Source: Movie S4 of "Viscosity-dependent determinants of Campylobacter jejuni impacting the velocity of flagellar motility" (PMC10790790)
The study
The authors film Campylobacter jejuni strain 81-176, a bacterium with a single flagellum at each pole, in liquid media of different viscosities. They compare wild type with mutants and measure the swimming velocity of individual cells by video tracking.

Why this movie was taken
It shows a mutant lacking the gene Cjj81176_0996 (Cj0977), which is co-transcribed with flagellar filament genes, in the high-viscosity condition. Cells were grown for 24 h as a standing culture at 37°C in microaerobic conditions in Mueller-Hinton broth thickened with methylcellulose to 40 centipoise (broth alone is 1 centipoise), diluted in medium of the same viscosity and placed under a cover slip. Imaging is dark-field microscopy with a 100x objective: bacteria appear bright on a dark background, and there is no fluorescent marker. Single panel. Companion movies show wild type and the same mutant at other viscosities. Frame interval and scale are not stated; many frames in the file are duplicates.

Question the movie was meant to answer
Do cells of this mutant move in high-viscosity medium, and if so how, and how much do individual cells differ?

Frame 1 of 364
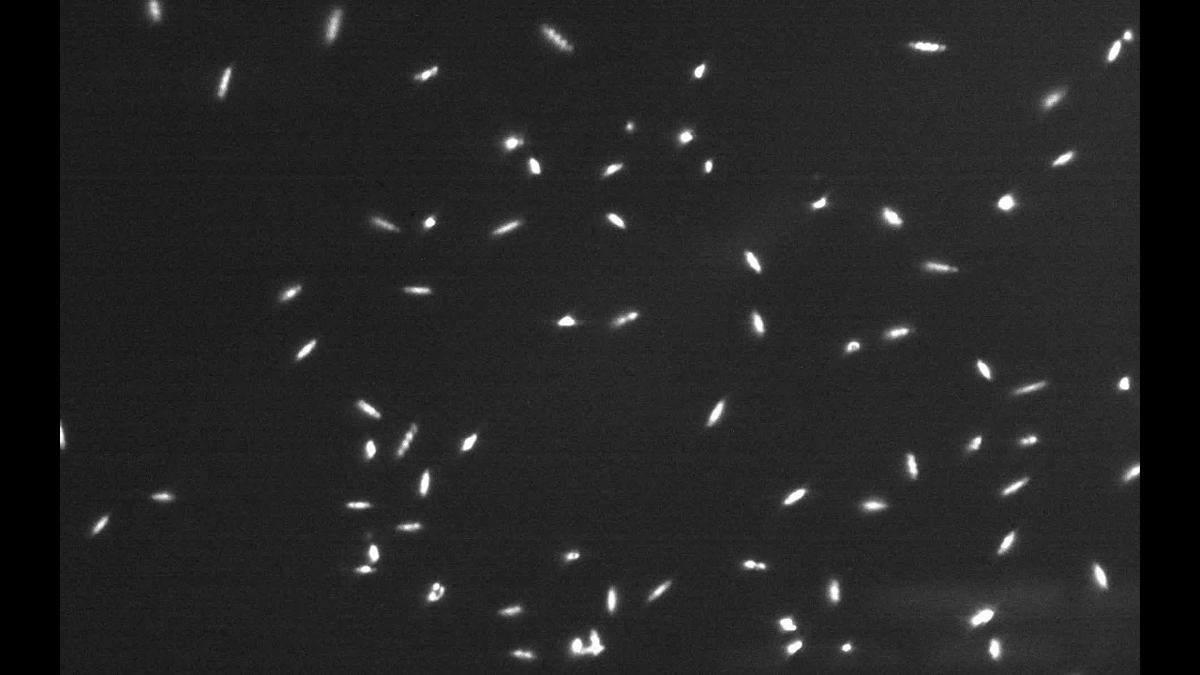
These are Cj0977-lacking *Campylobacter jejuni*, small helical cells that normally swim with one flagellum at each pole. At each pole an ion-driven motor turns a helical flagellin filament; work on wild type shows that the leading filament can wrap back around the body while the trailing one pushes, and that the corkscrew body helps the cell travel through viscous fluid such as mucus. Methylcellulose imitates that load. Cj0977 is made together with flagellar filament genes, yet earlier studies found that mutants still build flagella, so the open question is whether these cells can turn rotation into progress at 40 centipoise, and how evenly.

At the start, the population is mostly separate single cells pointing in many directions, with no shared alignment that would suggest flow. Several longer cells have a beaded or zigzag outline, consistent with the turns of a helical body. Others look compact, ring-like or round, which could be curved cells, helices seen end-on or coccoid forms. Two-lobed cells may be dividing or merely touching, and one small cluster lies among the singles. The thin filaments cannot be made out, so flagellation cannot be judged, and one still frame cannot separate swimmers from cells that are stalled or drifting.

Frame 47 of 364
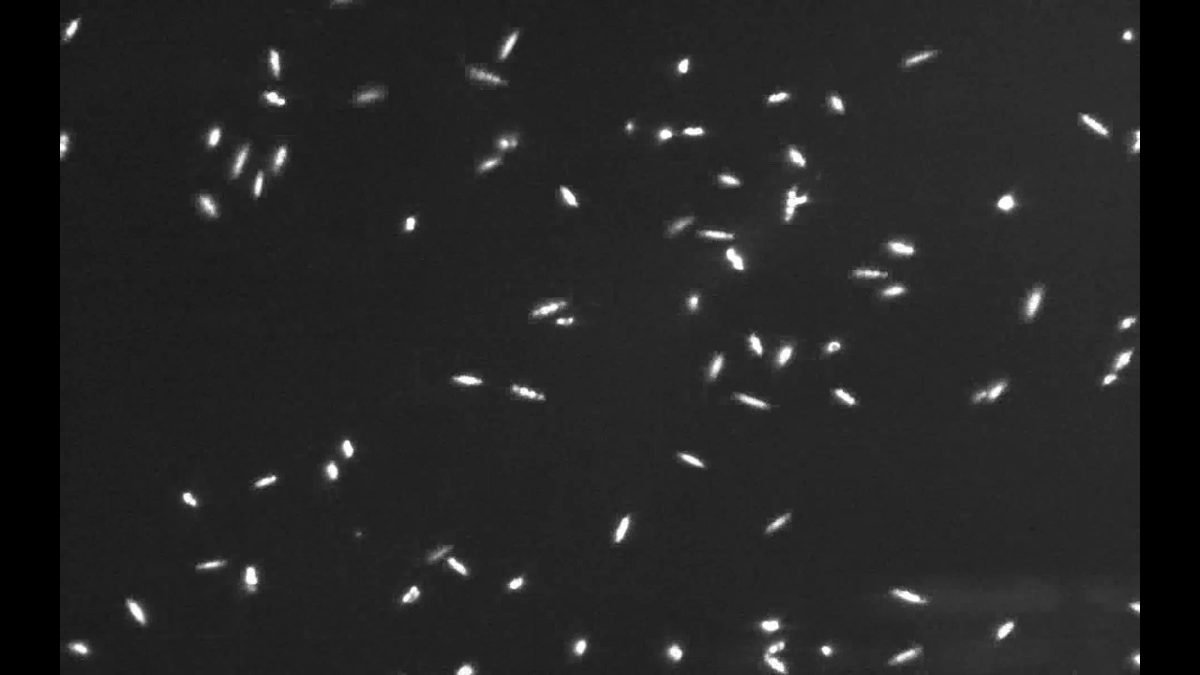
Most of these Cj0977-lacking cells are swimming at 40 centipoise, so losing the protein has not abolished flagellar propulsion. Elongated cells travel on smooth paths, usually within a few degrees of their own long axis, and a typical swimmer covers about half to two-thirds of its body length per frame. Headings are mixed and nearly cancel across the population, so bulk flow cannot be carrying them, and Brownian motion in fluid this thick should be far too weak. Rotating flagella are probably responsible, helped by the helical body.

About a quarter of the cells do not swim. The ring-like cell and several compact cells creep the same way, by about one body length or less over the whole interval. A two-lobed cell in mid-field and a bright round cell near the right edge have instead kept their places since the first frame. Because fixed cells sit among the creeping ones, the preparation itself is not shifting: slow flow is probably carrying suspended, unpropelled cells past others attached to the glass. The drifters may be curved or coccoid cells without working motors. Two small round spots also stay fixed and may not be bacteria.

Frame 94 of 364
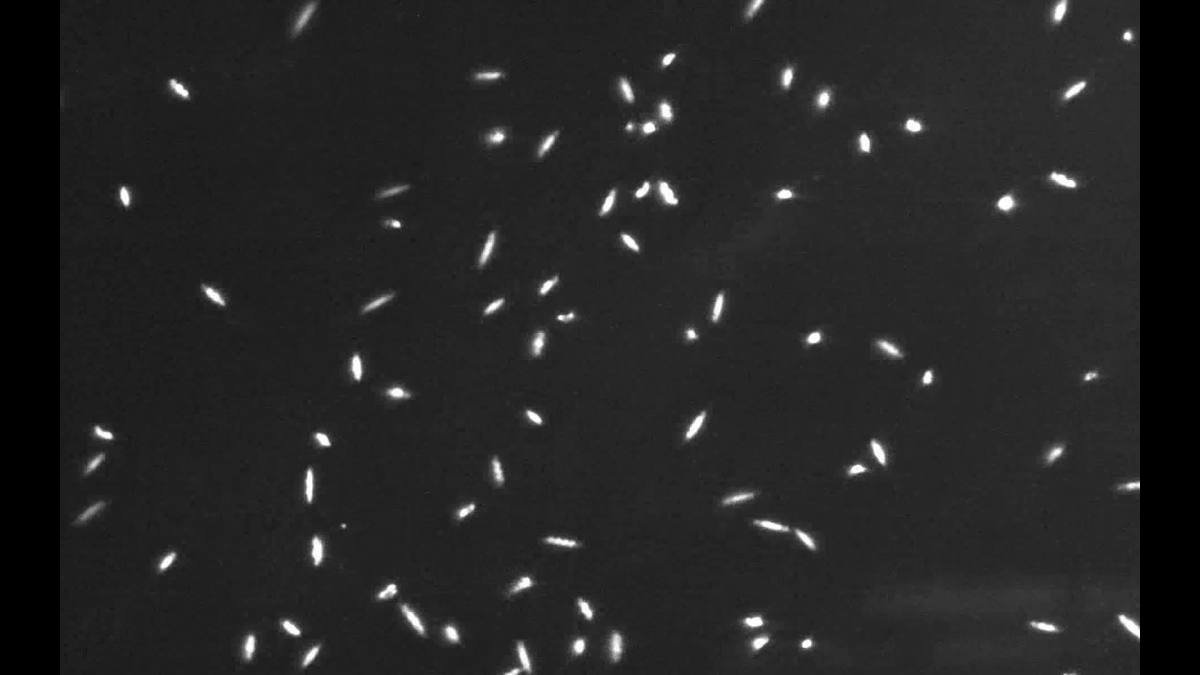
Propulsion in the Cj0977-lacking population is sustained, and one swimmer now shows how it can be redirected. A short elongated cell runs about a dozen body lengths along a gently curved course, stops at frames 91–92 and starts back the way it came without turning its body around. No neighbour is close, so this is a true reversal, most simply a change in motor direction or in which polar flagellum leads. Elsewhere pairs and V-shapes form and separate within a few frames, so these are swimmers passing rather than cells aggregating.

The slow cells split into types. The ring-like cell and several compact ones creep the same way at a similar rate, as suspended, unpropelled cells carried by slow flow would, while the two-lobed cell stays put, probably adhered to the glass. The ring-like cell closes gradually into a solid oval as it drifts, which suits a curved or helical body first seen end-on and slowly rolling. One compact cell edges along a different direction, its focus wavering, perhaps a weakly motile cell or one drifting at another depth.

The mutant's motility is therefore uneven between cells, but without visible filaments, missing flagella, idle motors and coccoid ageing after 24 h cannot be separated.

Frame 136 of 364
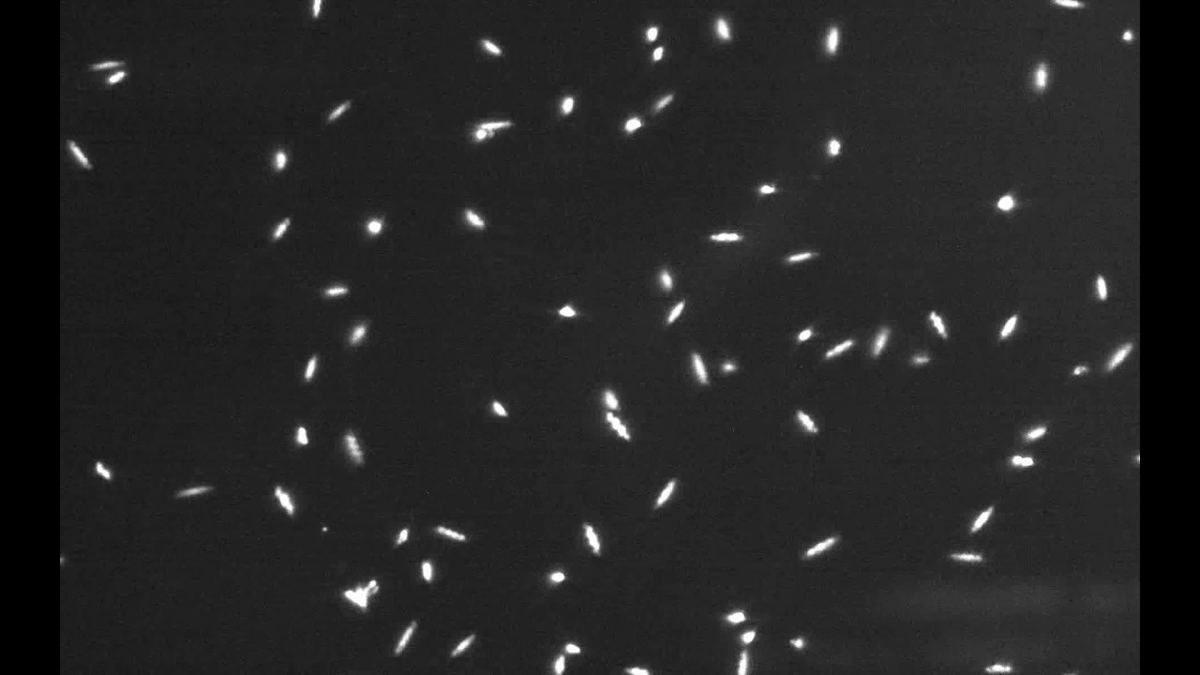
The Cj0977-lacking cells keep swimming with no general slowdown, and a bright, beaded elongated cell in mid-field shows that a single mutant cell can reverse repeatedly. It advances slowly, backs up at about frame 113, advances again from about 118 and backs up once more at about 131, keeping its body along the same line. Its retreats are about twice as fast as its advances, so its two polar flagella probably do not push equally well in the two modes. A second, slimmer swimmer stops at about frame 121 and also backs away.

Propulsion can also start from rest. A cell that has held its place for dozens of frames moves off at about a third of the usual swimming pace just after a swimmer crosses it (frames 124–128), as if a stalled or loosely attached cell had been freed.

The unpropelled cells give a clear result: a compact cell slides steadily over a tiny spot that stays fixed, so fluid is probably carrying it past something on the glass. The two-lobed cell also holds its place, but from about frame 105 it shows one bright body, perhaps by rolling. A small cell moves against the common drift, faster toward the end, perhaps with weak thrust. The late clump around a slow ring-like cell forms where swimmers meet it, so it does not yet show adhesion.

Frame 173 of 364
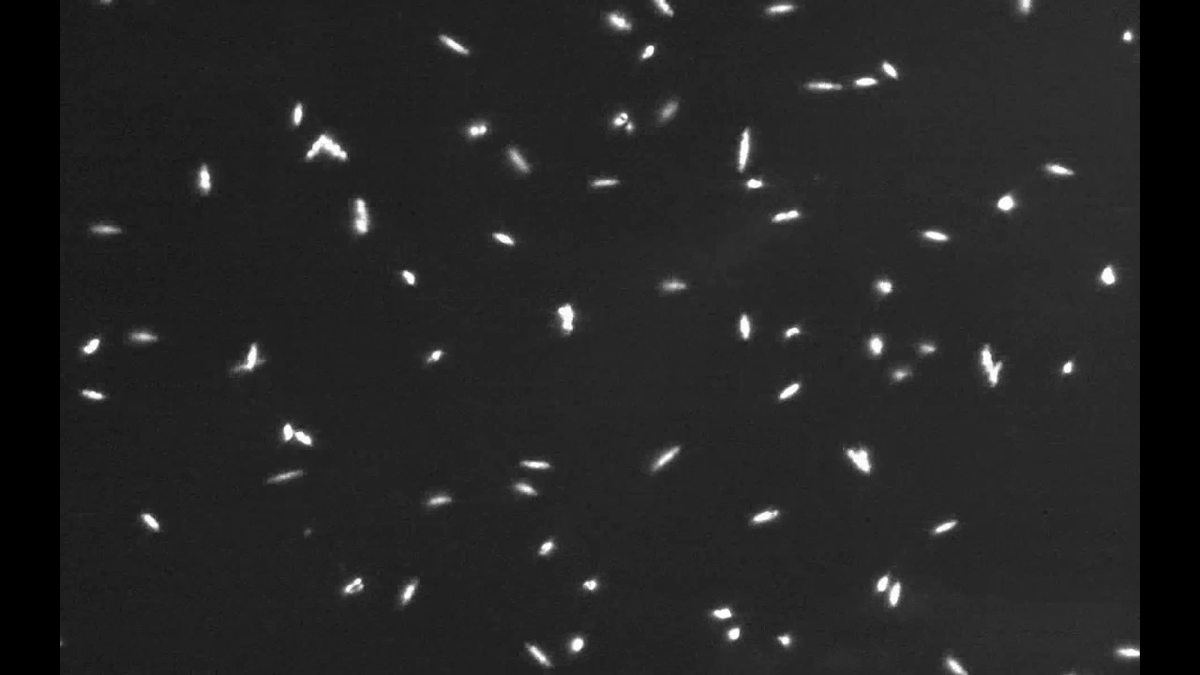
Cj0977-lacking cells continue to propel themselves at 40 centipoise without any evident fall in activity, and what varies is how individuals use their thrust. The beaded elongated cell in mid-field keeps shuttling: it advances to about frame 148, backs up nearly three body lengths by about 158, then advances again on a slightly tilted line. Followed without a break, it is one individual reversing, again retreating faster than it advances. A periodic switch in motor direction or pole dominance would explain this.

Intermediate cells are also clearer. The cell that left its resting place keeps swimming slowly; it is pushed or pulls back by about one body length as a faster swimmer passes it at frames 151–157, then resumes its course. The small cell travelling against the common drift keeps its heading and roughly doubles its pace late on, which favours weak, variable self-propulsion over steady flow.

The clump around the ring-like cell came apart: swimmers left and that cell remained, so this was a crossing, not adhesion. Several compact cells still share one slow drift, while others stay fixed, so unpropelled and probably attached cells coexist with fast swimmers. Flagellar number and motor output remain unseen.

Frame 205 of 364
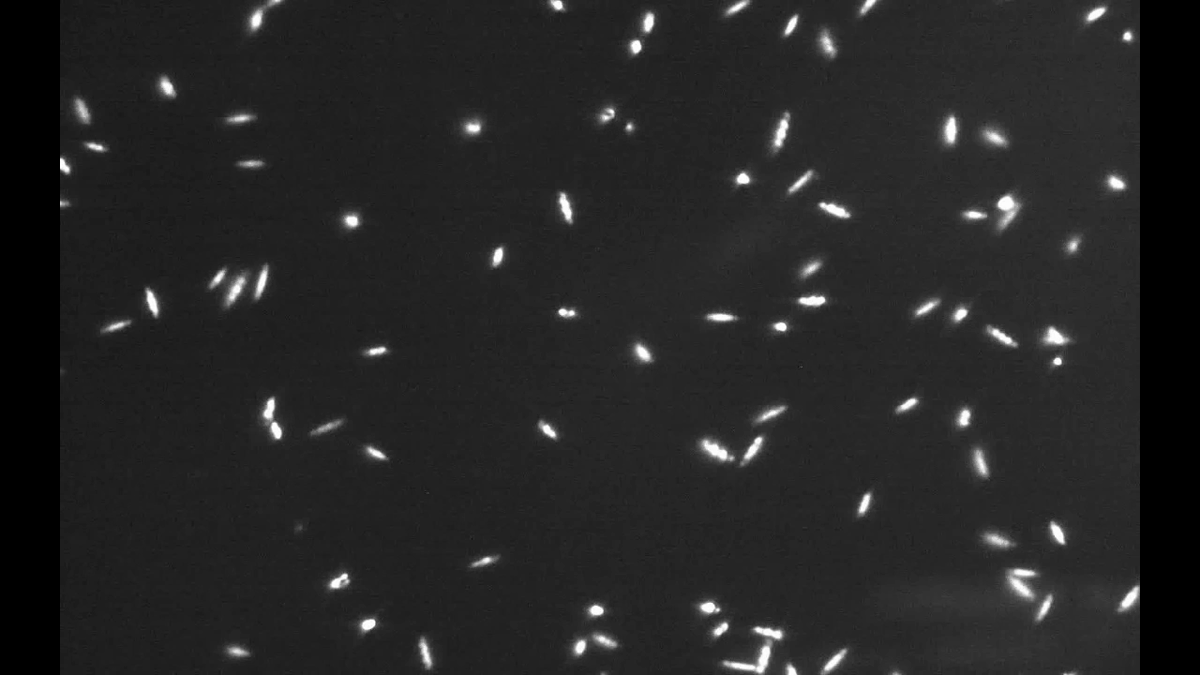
Most Cj0977-lacking cells still have enough working flagellar motors to swim through the thickened medium. Elongated cells leave their places within a few frames on many headings, and the V-shaped pair and the clump from the start are soon gone. The beaded shuttling cell reverses again: it backs up briefly at about frame 179, advances for some four body lengths from about 182 to 202, then starts back. Its motors are therefore working throughout, yet it stays near mid-field because its runs partly cancel.

The contrast with unpropelled cells is sharp. Compact cells in widely separated parts of the field all shift in the same direction by about half a body length over the whole interval. One slow flow probably carries them all, far too weak to account for the swimmers. The two-lobed cell shows both lobes again and stays put when a swimmer passes close by, which supports attachment to the glass.

A small cell near the bottom that moves faster than this flow does not keep one heading: its path bends until it cuts across the drift, while its neighbours drift as before. That favours weak thrust over a separate flow layer. Variation between cells thus persists, but its cause, whether absent filaments, idle motors or coccoid ageing, remains hidden.

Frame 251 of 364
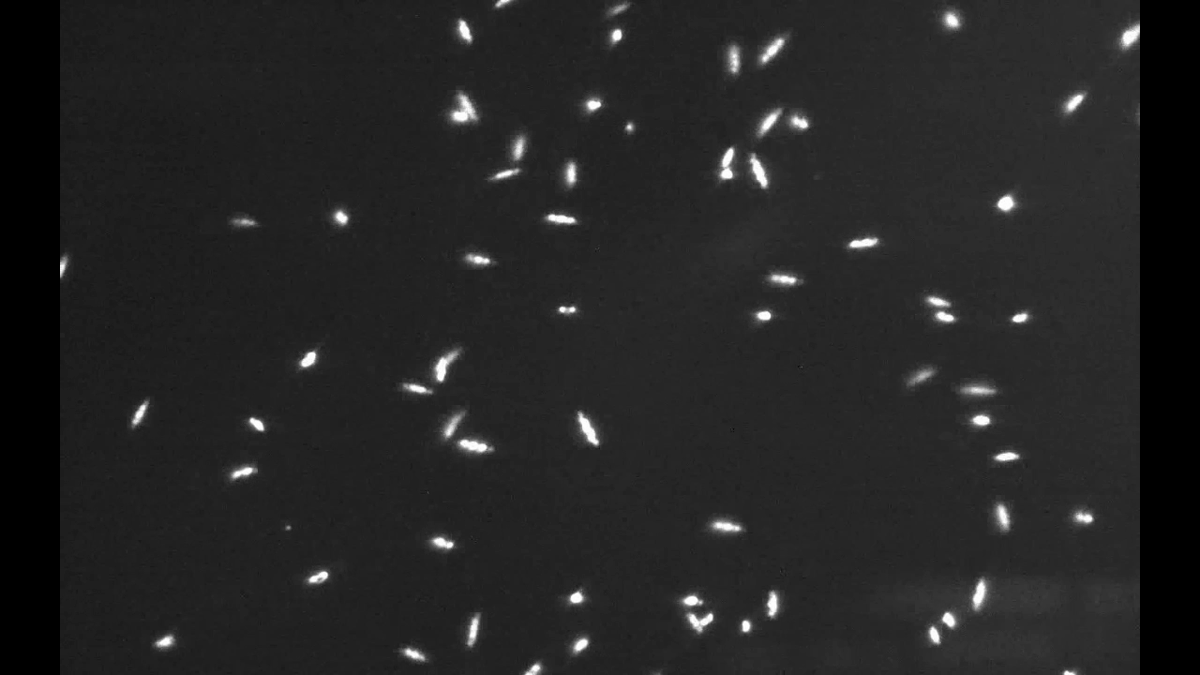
Cj0977-lacking cells continue to swim actively at 40 centipoise. Elongated cells leave their places within a few frames and turn up elsewhere on mixed headings, and the parallel trio and the angled clusters soon break up. One swimmer enters at the top of the field, stops at about frame 211 and backs out along its own line, another reversal without a turn. Fewer elongated cells are in view by the end, about 46 against 63, while most slow cells remain. This probably reflects swimmers leaving the field or the focal plane, because loss of motility should leave stalled bodies behind.

The passive-flow reading gains support: a tiny, faint particle, probably not a whole cell, creeps the same way and at the same pace as the compact cells. One compact cell keeps this steady drift even when a swimmer passes alongside. In contrast, the two-lobed cell and a bright round cell near the right edge hold still as neighbours depart, consistent with adhesion.

The small cell near the bottom turns around: after moving across the flow to about frame 226 it comes back at several times the drift speed. Two swimmers cross it mid-turn, so its identity is probable rather than certain, but steady flow alone would not bend one path while neighbours keep theirs.

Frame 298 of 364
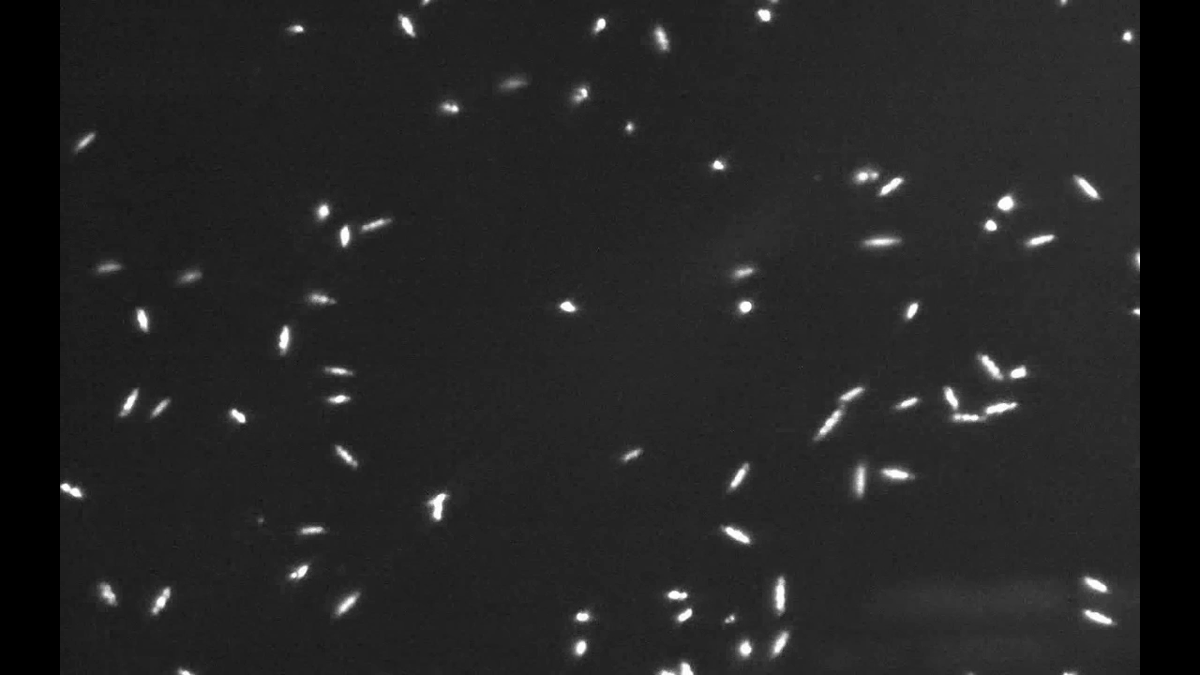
Cj0977-lacking cells are still swimming at 40 centipoise, and elongated cells become more numerous again, from the mid-forties to about fifty-five mid-interval, so swimmers had probably moved out of view rather than lost motility. Three isolated cells reverse in plain view. One shuttles to and fro, turning at about frames 259 and 269; a long beaded cell stops at about 281 and retreats up its own path; a third turns back at about 287. None swings its body around, so the other end simply leads, as expected when a cell with a flagellum at each pole switches which one leads.

Another small cell shows how propulsion can fade within an individual. It moves toward the bright attached cell near the right edge at up to about ten times the common drift, then in progressively shorter steps until it barely matches that drift. Weakening motor output would explain this, as would a change in thrust between its poles or drag near the glass. It does not visibly touch the attached cell.

The compact cells still creep together, one of them unaffected by a swimmer pausing or passing beside it. The two-lobed cell keeps its place but ends as a single bright body with no swimmer beside it, so it is probably rolling or pivoting on an attachment point.

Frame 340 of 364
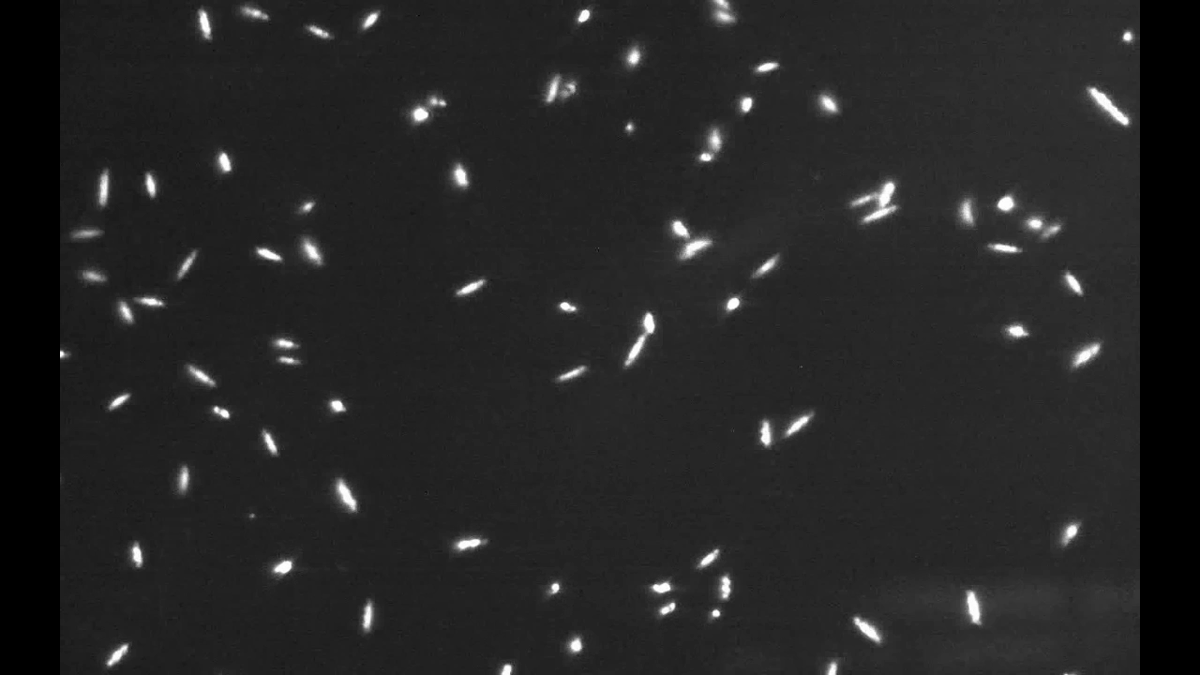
Cj0977-lacking cells are still swimming at 40 centipoise, with no visible loss of population activity. Elongated cells enter the nearly empty centre while the lower right thins out, and an angled trio comes together in mid-field and is soon gone, again a crossing rather than aggregation. What looks like one unusually long body near the upper right edge at frame 340 is two swimmers, separate at frames 337–338, that travel the same line and overlap as one catches the other. A further swimmer runs about eight body lengths, stops at about frame 337 and backs up, so reversals remain part of this population's movement.

The ring-like cell and several compact cells keep their common slow drift. One of them, round at first, later looks short and tilted, so its roundness was probably partly orientation, which weakens a coccoid reading for that cell. The two-lobed cell shows both lobes again without leaving its place, after dozens of frames as a single body, favouring slow pivoting on an attachment over a swimmer's overlap.

The compact cell near the bottom first cuts across the drift, then merely creeps along with it. Faltering weak thrust would explain this, though a local flow difference remains possible.

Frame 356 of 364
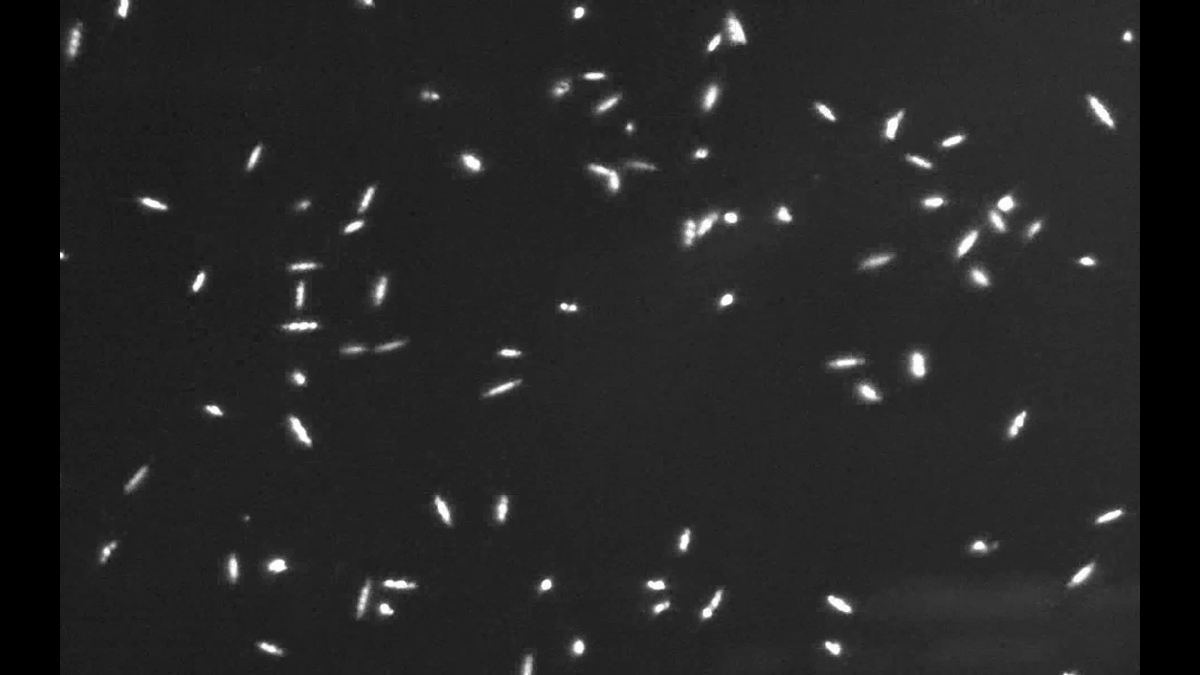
Individual Cj0977-lacking swimmers hold nearly straight courses along their long axes. Two cells with beaded, probably helical bodies run almost parallel toward the top of the field, one from the bottom and one from mid-field. The first covers roughly a dozen body lengths. Neighbours hold their own headings leftward, up to the right or down to the right, so flow cannot explain this. Sustained thrust from flagellar rotation probably does.

Swimmers also differ in pace over the same interval. A thick cell at the upper right covers only about a quarter of the faster beaded cell's distance, then appears to back up slightly without turning around, as a polar bacterium could if motor direction or pole dominance changed, though a swap remains possible.

The ring-like cell and its compact companions merely creep, and the two-lobed cell stays put. These tracks give relative speeds only and cannot show whether the mutant matches wild type.

